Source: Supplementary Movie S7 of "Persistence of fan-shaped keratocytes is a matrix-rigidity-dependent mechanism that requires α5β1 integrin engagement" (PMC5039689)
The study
The authors culture epithelial keratocytes from scales of the Central American cichlid Hypsophrys nicaraguensis on surfaces of different stiffness and protein coating. They examine cell shape, movement and adhesion, and the parts played by two integrin receptors, α5β1 and αVβ3.

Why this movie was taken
It belongs to the integrin experiments. Cells sit on a stiff surface coated with vitronectin, which αVβ3 binds but α5β1 does not. Fibronectin, which both can bind, is added to the culture medium during filming, at 42 min 50 s by the legend (43 min 05 s in the main text). Greyscale transmitted-light time-lapse, single panel, no fluorescent marker. The supplement says a single keratocyte; the matching figure legend says six. The printed clock runs from 0:00:00 to 2:18:20 (h:min:s); playback is accelerated 250×. The frame interval for this movie is not stated. Scale bar 50 µm.

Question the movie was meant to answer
How do keratocytes on vitronectin behave before and after fibronectin is added to the medium, and does anything change?

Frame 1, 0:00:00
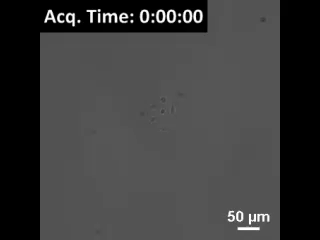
Fish keratocytes are scale epidermal cells that crawl fast, probably serving rapid wound closure in the fish. In a typical migrating cell, actin polymerization pushes out a broad, thin lamellipodium, integrins couple the actin network to the coated surface, and myosin II contraction helps pull in the rear and carry the rounded cell body forward. Adhesion must be strong enough for traction yet release in time.

Here the stiff surface offers vitronectin, so αVβ3 can engage it while α5β1 has no ligand in the coating. Fibronectin added at about 43 min will give α5β1 a ligand and αVβ3 a second one. It could adsorb to the surface and open new adhesions, or act in solution by occupying or activating receptors, so a change in behaviour would not by itself identify the receptor.

At the start, a loose group of small bodies, mostly about 10 µm across and one elongated, lies within roughly 100 µm, probably separate keratocytes or their thick cell bodies. No fan-shaped lamellipodium can be made out, but such thin sheets give little transmitted-light contrast, so I can't tell poorly spread cells from spread ones. The fainter specks may be debris, making the count uncertain. One frame cannot show motility; this is the pre-fibronectin baseline.

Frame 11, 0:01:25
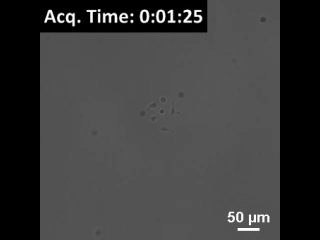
The keratocytes are staying put on vitronectin. Over 85 s none of the bodies shifts by more than about 2-3 µm, whereas keratocytes crawling at the 10 µm/min or more often reported on permissive surfaces would have covered at least 14 µm. αVβ3 is probably holding them to the coating, but attachment alone is not producing visible net crawling. Weak polarization, adhesions that release too slowly, or incomplete recovery from plating could each explain this.

The group now resolves into six sharply outlined bodies, matching the figure legend and settling the earlier count; the blurred, unmoving spots are probably debris out of the focal plane. Two cells are compact and round, while the others are angular or tapered, one of them a spindle and another with a thin process, which suggests uneven attachment. Because compression clears over these frames, I can't say the process is new growth. No broad lamellipodium is evident.

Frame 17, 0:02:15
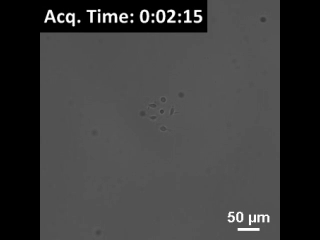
The four angular keratocytes are remodelling on vitronectin without really travelling, so their cytoskeleton is active even though net crawling is small. The spindle cell changes most: its long process fades and shortens by several micrometres, mostly after 1:40, while its body leans and shifts about 3 µm and a thin side process stays out. Actomyosin contraction pulling in an arm whose adhesions have let go would fit, though thinning below visibility could look similar. The lowest cell edges about 2-3 µm away from its thin process, which could be a tail or retraction fibre still anchored behind it, and the two cells on the other flank become narrower and more elongated.

These shifts, a few micrometres in 50 s, are slow for keratocytes. αVβ3 probably supports local attachment and release, but not a stable, single leading edge. The two round cells stay unchanged, perhaps barely spread or inactive. The earlier "staying put" therefore holds for position but not for shape.

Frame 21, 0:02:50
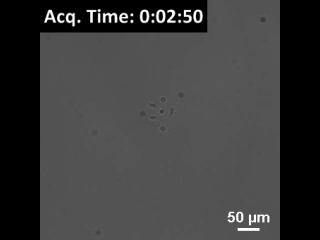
Retraction is now outpacing protrusion in at least two of the keratocytes on vitronectin, and none gains ground. The spindle cell takes in the side process that had stayed out: it shortens from roughly 12 to 5 µm in 35 s, already shorter by 2:30, as the lower tip withdraws and the body becomes broader and blunter. The lowest cell rounds up, and its thin process fades and appears shorter while the body shifts only about 1 µm. Myosin-driven contraction against αVβ3 adhesions that are letting go would explain both, with the recovered material returning to the body; lost membrane contrast could exaggerate the shortening.

The upper flank cell loses a small foot and tilts, its taper now pointing away from the group, so it is probably redistributing its attachments rather than simply detaching. Its flank neighbour changes little, and the two round cells do not visibly change. Adhesion is turning over locally, but without a sustained front to convert that into crawling.

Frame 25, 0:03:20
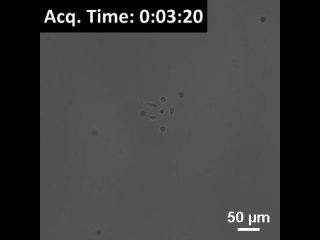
The spindle keratocyte finishes taking in its side process. A short foot still shows at 3:05, but by 3:20 it is almost gone and the cell is a smoother, compact wedge that has hardly moved. Retraction spread over about a minute suggests that its adhesions yield piecemeal under contraction, probably αVβ3 contacts with vitronectin. Losing this side contact has not freed the cell to crawl.

The two flank cells do something different: their pointed ends, both facing away from the group, look about 2 µm longer while their bodies move no more than about 1 µm. That could be slow protrusion, or a thin arm becoming easier to see, and it is close to the limit of this image. The lowest cell keeps a faint remnant of its process, so the retraction there has slowed or stalled, and the two round cells stay unchanged. Individual cells are still reshaping on vitronectin without committing to a direction.

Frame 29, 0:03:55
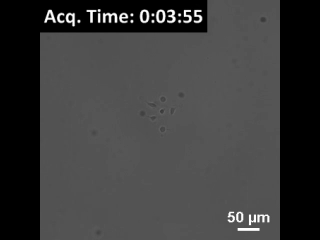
The keratocytes on vitronectin are now extending small protrusions again, though none is crawling away. The wedge-shaped cell, which had just taken in its side process, leans outward and draws its upper corner into a point by 3:55, its body shifting only about 2 µm. The upper flank cell's pointed arm reaches about 3 µm further from the group, making slow extension likelier than the visibility effect I allowed earlier. Its lower neighbour instead goes from a flat spindle to a deeper, three-cornered body that keeps its thin arm, as if contraction were redistributing its volume between anchors.

The central round cell shows a small nub by 3:40 that persists at 3:55, so "inactive" no longer fits it; the other round cell stays unchanged. The lowest cell retains its thin process, and a speck appearing beneath it could be a process tip or debris. Probably, local actin-driven protrusions still compete within cells, without one becoming a dominant front.

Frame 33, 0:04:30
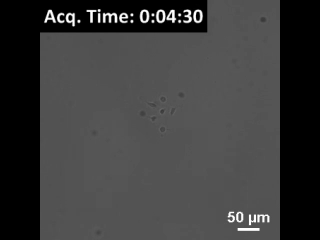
The keratocytes keep reshaping in place on vitronectin, and the small protrusions begun earlier still don't lead to crawling. The wedge-shaped cell tilts a little further and narrows into a slanted, more parallel-sided body by 4:30, with only about 1 µm of displacement. Its drawn-out upper corner has not become a broad front, so it is probably contracting across its width while held near its ends.

The lower flank cell changes from a fairly smooth triangle to a more lobed body, mainly after 4:10, with a corner rising on its inward side while its outward arm remains and perhaps shortens slightly. A new weak protrusion or contraction between separate αVβ3 contacts would both fit. The central cell keeps its nub and looks slightly more elongated along it, which supports a real, slow protrusion.

The upper flank cell's arm stops gaining visible length, so its extension was brief. The uppermost round cell and the lowest cell, which retains its thin process, hardly change.

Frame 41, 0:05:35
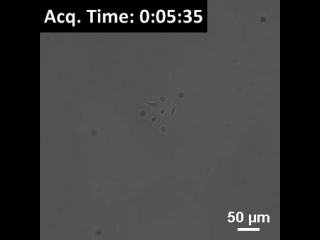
The keratocytes on vitronectin are sorting into cells that stretch along one axis and cells that pull in, and still none crawls away. The wedge-shaped cell becomes a spindle, already tapering at 5:00. By 5:35 a thin arm ending in a small dot extends several micrometres beyond its old upper corner, while its body stays within about 1 µm. The upper flank cell's arm looks nearly 10 µm longer, mostly after 5:00, so its extension had only paused. A faint outline lay beyond its tip earlier and is gone now, so the arm may partly be an existing thin sheet or fibre drawn into a thicker strand under tension.

The lower flank cell loses its outward arm by 5:00, then becomes a slanted oval about 2 µm further out. The central cell's nub disappears, so that protrusion was transient, and the lowest cell's thin process fades. Retraction followed by re-extension along narrow arms suggests contraction between few αVβ3 anchors, probably without the broad actin front needed for gliding.

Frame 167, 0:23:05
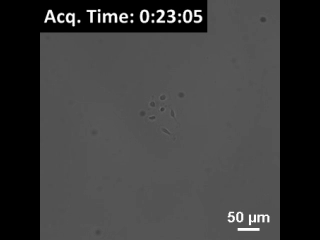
The keratocytes on vitronectin keep cycling between extension and retraction, and the bodies still end within about 8 µm of where they began after 17.5 min. The lowest cell shows this best: it sends an arm outward by 8:20, lengthens it through 14:30, pulls in and rounds up by about 18:00, then re-extends in nearly the same direction by 23:05. Protrusion is therefore repeatable, but probably collapses when contraction overcomes its few αVβ3 contacts.

The spindle cell instead changes direction. It broadens into a triangle at 8:20, regrows its upper arm, then points straight outward at 20:00 and toward the lowest cell's side at 23:05, so its polarity is probably unstable. The upper flank cell loses most of its long arm by 8:20, stays a short spindle until nearly 17:00 and is compact from about 18:00, while the lower flank cell repeatedly reorients. The central cell shifts about 5 µm and again shows a nub. Several arms end in a small rounded knob, probably a local adhesive foot; fainter lines near the tips could be edges of thin lamellae, so hidden spreading remains possible.

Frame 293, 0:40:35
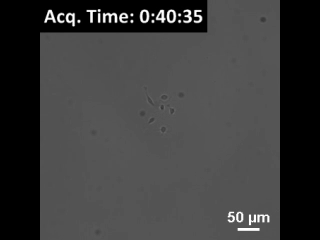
The keratocytes complete almost all of the vitronectin-only baseline still searching in place: they build and lose one-sided arms repeatedly, but no cell sustains one into crawling. The upper flank cell, compact before, sends an arm outward by 26:10, lengthens it by 28:55, swings and shortens it through 34:45, rounds up by 35:35, then stretches again to about 45 µm by 40:35. Its body ends only about 10 µm away, the largest net shift here and under 1 µm/min on average.

The spindle cell turns from pointing toward the lowest cell's side to pointing sideways at 34:45, then upward, before contracting. The lowest cell rounds up, extends away from the group at 34:45 but to the opposite side from its earlier arm, lies sideways at 37:50 and rounds again, so its earlier repeatable direction did not last. The lower flank cell also re-extends and shortens, while the uppermost cell only becomes slightly oval.

Because neighbours cycle out of step, each cell's own balance of protrusion, αVβ3 grip and contraction probably sets the timing. Fibroblasts on vitronectin likewise make unstable protrusions and wobble around fixed positions (PMC4796868), so this may be a general weakness of that coating. Fibronectin is not yet present, so any later response must exceed this restlessness.

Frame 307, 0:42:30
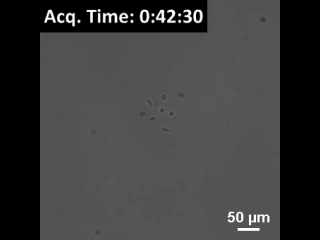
The keratocytes reach the end of their vitronectin-only baseline still cycling in place, now mostly contracting. The upper flank cell takes in its long outward arm, mostly by 41:40, and becomes a spindle roughly 22 µm long, with only a faint outline left beyond its tip. The central cell stretches at 41:40, then rounds up by 42:15 with its body about 6 µm nearer the lowest cell. The spindle cell retracts its inward process and shifts about 5 µm the same way, while the lower flank cell loses its tail and moves inward. Myosin contraction probably pulls each body toward its remaining αVβ3 contacts when one end releases, giving a brief step rather than sustained crawling.

The lowest cell does the opposite, going from round to a spindle pointing outward, so protrusion persists. Several contractions overlap here, which makes the cycles look less independent than I suggested, though it may be chance. Fibronectin is not due yet and cannot explain it.

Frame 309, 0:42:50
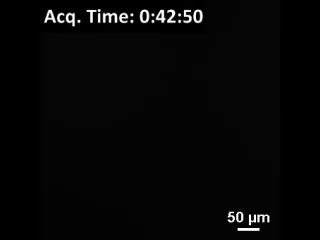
The keratocytes can't be seen at 0:42:50: the field goes dark at the moment the legend gives for fibronectin addition, so illumination was probably lost or blocked while the medium was handled. Nothing here says the cells detached or responded. Their last visible state, 20 s earlier, is the baseline to compare against: two spindles with the other four compact, all still in a loose group and none crawling.

If fibronectin is entering now, it still has to mix through the medium and reach the cells before α5β1 can engage it, either in solution or after adsorbing to the vitronectin surface. Soluble ligand could act within seconds to minutes of arrival, while building up a new adhesive layer would probably take longer, so the delay before any change may be informative. The addition itself may also disturb the cells through flow, temperature or focus, so a jump in position or contrast when the image returns would not by itself be an integrin response.

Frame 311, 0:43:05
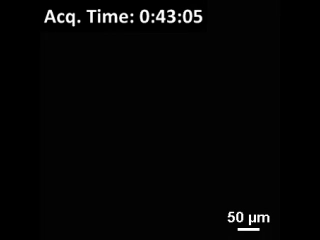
The keratocytes remain out of sight at 0:43:05, so their behaviour over these 15 s is unknown, and nothing here counts as a response to fibronectin or a lack of one. The field is still dark at the main text's addition time as well as the legend's, so the dark period spans both and the movie so far can't tell which is right; that leaves a 15 s uncertainty in when α5β1 could first meet its ligand.

The gap matters little for slow changes, since these cells took about a minute or more to build or lose most arms on vitronectin. A fast reaction to soluble fibronectin or to the disturbance of adding it, such as sudden contraction or partial release, could begin unseen. The first visible frame may therefore already be a post-addition state rather than a clean starting point.

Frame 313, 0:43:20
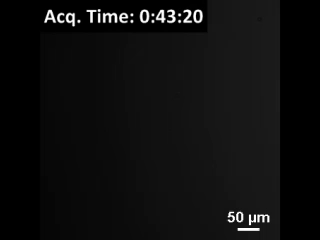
The keratocytes still can't be read at 0:43:20, 15 to 30 s after the two stated fibronectin addition times. Light is only partly back and uneven across the field. The few faint marks that emerge are too weak to tell cells from debris, let alone to judge an outline or an arm. Poor light explains their absence, so nothing here suggests that the cells detached or rounded up.

Fibronectin may already be reaching them, but how fast depends on where it was added and how well it mixed. α5β1 could then begin binding soluble ligand, while adsorption to the vitronectin surface has probably only started. The unseen interval since the last clear view is now about a minute, long enough on this surface for a cell to take in or build an arm. A changed shape when the image returns could therefore still be ordinary cycling; sustained crawling would be stronger evidence of a response.

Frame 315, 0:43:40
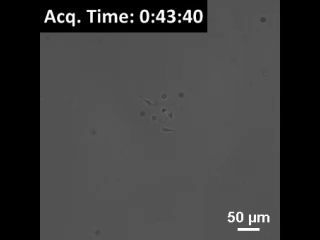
The keratocytes have come through the fibronectin addition still attached in their loose group, with no sign of mass detachment or rounding. All six are visible again 35 to 50 s after the two stated addition times. Three are compact, the spindle cell is short and narrow, and none has the broad fan of a gliding keratocyte.

The upper flank cell is a spindle whose thin outward arm is readable again, making it nearly 40 µm long, against about 22 µm before the dark period. The lowest cell remains a spindle with a fine process drawn out from one end. Both shapes occurred on vitronectin alone, so they probably continue the ordinary cycling, although the altered light could also change how visible such thin arms are.

α5β1 may already be meeting soluble fibronectin, but any binding has not yet produced a recognizable new behaviour. The fixed specks return to within about half a micrometre of their old places, so the handling did not shift the view. Since the last clear view the bodies have moved about 2-5 µm, in different directions, which is still within the restlessness seen on vitronectin.

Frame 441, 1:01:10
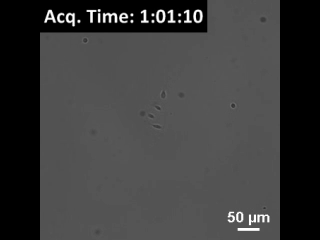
Two of the six keratocytes break out of the baseline cycling and crawl, the first clear change since fibronectin was added. The upper flank cell starts while still stretched between a knobbed arm in front and a thin strand behind: its body creeps outward at 4-5 µm/min around 0:46:30 and about 12 by 0:48:40. Arm and strand then give way together, it is compact by 0:49:30, and it glides at 14-18 µm/min to end roughly 200 µm from where it started. The spindle cell follows on the opposite side: it advances at about 8-14 µm/min from 0:51 while still stretching and pulling in, and by 0:58:20 is a round body travelling at about 17 µm/min. Their diverging, persistent paths, with the background specks fixed, argue against flow or stage shift.

The front therefore seems to pull before the rear lets go. When the first glide is averaged along its direction of travel, a very faint crescent lies ahead of the body and none behind, probably the edge of one thin lamellipodium. A lag of about 5 to 12 minutes suits fibronectin mixing and adsorbing, then α5β1 gaining grip, but αVβ3 binding fibronectin, or slow intracellular signalling, could also explain it. The other four still reshape locally, and even the long-quiet uppermost cell now elongates, so the response is uneven.

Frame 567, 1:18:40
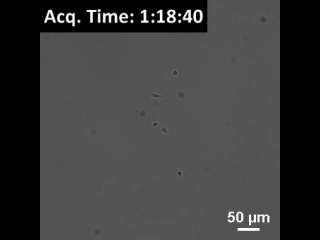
The response to fibronectin is spreading. A third keratocyte, the central one, rounds up and leaves the group by 1:03:55, then crawls about 270 µm at 13-17 µm/min. The former spindle cell still glides at roughly that speed, but both cells make wide turns and it loops back toward the group, so their motility persists while their direction does not. Averaged along the direction of travel, both show a faint crescent that begins beside the body and reaches about 12-15 µm ahead of it, with nothing behind. Because it stays in front as they turn, it is probably the edge of one dominant lamellipodium that steers asymmetrically. The first glider passes behind the clock.

The uppermost cell stays stretched until about 1:13, when the end of its arm breaks away. The body contracts to a compact shape by 1:15:35, leaving a thin, stationary sliver aligned with the former arm. Strong integrin grip there probably outlasted the arm itself. The cell then re-extends in another direction.

The lower flank cell shifts about 30 µm after 1:15:35, possibly starting to crawl. This staggered recruitment suggests that cells cross a threshold individually, through α5β1 engagement or αVβ3 binding fibronectin; motility alone can't distinguish them.

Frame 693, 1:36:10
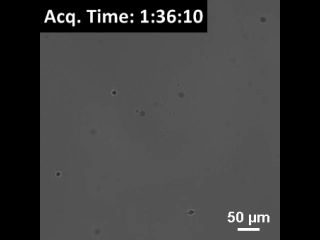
The remaining three keratocytes have now switched to gliding, so all six have left the cycling state since fibronectin was added. The stretched uppermost cell moves at about 6-9 µm/min while it still drags a thin tail, which remains at 1:21:40. As the tail lets go its body surges to about 24 µm/min around 1:22:30, then settles at about 13-18 µm/min as a compact cell. The lowest cell, pointed at first, likewise becomes compact and speeds up from about 8 to 14-19 µm/min. The lower flank cell confirms the start I suspected earlier. The brief surge looks like recoil: the front had probably been pulling against an anchored rear, and its release lets protrusion and myosin contraction pull the same way.

The central cell holds about 17 µm/min along a gentle arc, while the newly recruited lower flank cell turns back sharply, so speed is more uniform than steering. The original site is empty except for fixed specks, including the remnant.

Starts spread over about 5 to 38 minutes favour individual thresholds over a shared trigger, although the last two cells speed up within about a minute of each other, which may be chance. Integrin engagement with fibronectin fits, but without an untreated control, time in culture could contribute.

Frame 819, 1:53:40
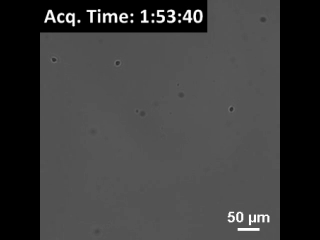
The keratocytes now hold the gliding state stably, about 70 minutes after fibronectin was added, with no return to arm-building. The lower flank cell crosses the field past the fixed specks for about 280 µm at a steady 15-18 µm/min, in a gently waving path that is almost straight. Its compact body is about 1.2 times wider across its path than along it, and the lowest cell's, before it leaves, about 1.7 times. That orientation is typical of keratocytes pushed by a broad front, and averaging the crossing along its direction of travel shows a faint crescent just ahead of the body and not behind, probably the lamellipodium.

Two cells crawl out of view by 1:42:00: the central one over one side edge and the lowest over the bottom edge. At 1:50:35 one appears at the side edge and another from under the clock, both moving at about 18 µm/min. The edge cell could be the one that left there earlier, curving back, but identities are uncertain.

Speeds this even suggest that integrin grip, actin protrusion and rear release are balanced within each cell. Whether α5β1 or αVβ3 supplies the grip on fibronectin remains unresolved.

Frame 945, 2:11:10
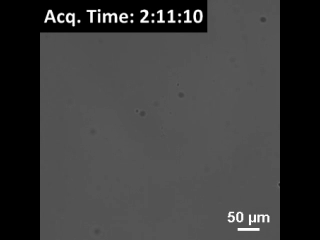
The keratocytes keep gliding until they have crawled out of view, so the field empties through sustained motility rather than detachment. The lower flank cell, nearest the side edge, holds about 16-17 µm/min on an almost straight path and is gone by 2:02:15. The cell that had come out from under the clock travels at about 17-19 µm/min while curving through about 125° between 1:53:40 and 1:58:40, so it completes a U-turn and goes back under the clock without slowing or pulling out an arm. The third heads under the clock at about 18 µm/min. A turn without loss of speed suggests that the front is reoriented rather than dismantled, probably by uneven actin protrusion or grip along it.

From 2:02:15 to 2:08:20 no cell is visible, though the clock could hide some. Only the fixed specks remain, which supports reading them as debris or cell remnants. A body cut by the side edge at 2:11:10 must have moved in, so at least one keratocyte was probably still crawling about 88 minutes after fibronectin was added; it could be a returning cell or a newcomer.

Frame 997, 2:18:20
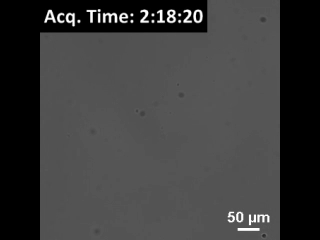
A keratocyte is still gliding at the end of the movie, about 95 minutes after fibronectin was added, which settles that the body cut by the side edge at 2:11:10 was a crawling cell. It enters and covers roughly 120 µm in just over 7 minutes at about 16-20 µm/min, while the debris specks stay fixed. Its path bends gently, by about 20°, mostly before 2:14:45, and its body stays compact without visible arms or pauses (the scale label partly hides it around 2:16). Probably, one lamellipodium keeps pushing while the rear releases in step. Whether this is one of the original six or a newcomer remains unknown.

Overall, these cells go from cycling in place on vitronectin to persistent gliding after fibronectin. α5β1 gaining a ligand is a plausible cause, but the movie alone cannot exclude αVβ3 binding fibronectin, or time in culture.

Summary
Keratocytes crawl when actin-driven protrusion, integrin grip and myosin contraction stay coordinated, with the front advancing as the rear releases. On vitronectin (0:00:00 to 0:42:30) six cells stayed attached, probably through αVβ3, but cycled in place. They built thin, knob-ended arms, contracted and re-extended in new directions, never straying more than about 15 µm from where they began. The field was dark or unreadable from about 0:42:50 to 0:43:20, around fibronectin addition, and the cells reappeared at 0:43:40 in similar shapes.

From about 0:48:30 the upper flank cell began crawling and by 0:49:30 had lost its arm; the spindle cell was gliding by 0:58:20 and the central one by 1:03:55. By 1:24:30 the lower flank, uppermost and lowest cells had followed, so all six glided as compact bodies, mostly at 13-19 µm/min. They kept going until they left view, and one cell, original or newcomer, was still crawling at 2:18:20. Broad lamellipodia are too faint to follow in single frames, but averaging glides along their direction of travel shows a faint crescent ahead of the body and none behind, which supports a single stable front.

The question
Before fibronectin, the keratocytes are active but nearly stationary on vitronectin; afterwards they become persistent, fast crawlers. The behavioural change is clear: 0:00:00, 0:03:55 and 0:42:30 show the same loose group, 1:01:10 shows two cells far away and four remaining, and by 2:18:20 the original site is empty apart from specks.

The cause is answered only partly. The timing supports fibronectin, and α5β1 gaining a ligand is plausible. In fibroblasts, too, vitronectin gave unstable protrusions and fibronectin persistent migration, but blocking either receptor reduced that persistence (PMC4796868), so αVβ3 may take part. The movie lacks a medium-only addition and receptor blocking, so handling and time in culture also remain possible; in the paper's Movie S6, cells on a fibronectin coating with α5β1 antibody also go from radially spread to gliding fans during filming. The dark interval hides any immediate response.

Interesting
1. Cells switched individually, about 5 to 38 minutes after addition, though the last two sped up together. They may differ in receptor number or in the fibronectin needed to cross a threshold. The staggering is clear, its cause unknown. Vary fibronectin dose while imaging labelled fibronectin and surface α5β1, with medium-only and blocking-antibody controls.

2. Crawling began before the arms were lost. The upper flank cell reached about 12 µm/min while still tethered behind, and the uppermost moved at 6-9 µm/min with its tail attached, then surged to about 24 as it released. The front probably pulls against the anchored rear until it gives way. I am fairly confident of this order in those two cells, not of the mechanism. Image actin, myosin and adhesions through the switch, and inhibit myosin just before it.

3. Tiny fixed specks absent at 0:42:30 remain where cells had been, one at 1:01:10 and several at 2:18:20. One is clearly cell-derived: the end of the uppermost cell's arm broke away at about 1:13 and stayed. They may be torn adhesion sites or membrane fragments, showing that grip locally outlasts the cell's own strength; a trailing fibre in Movie S6 leaves a similar dot. The origin of the others is less certain, since debris could settle there. Label membrane and integrins, and compare deposits on vitronectin with and without fibronectin.

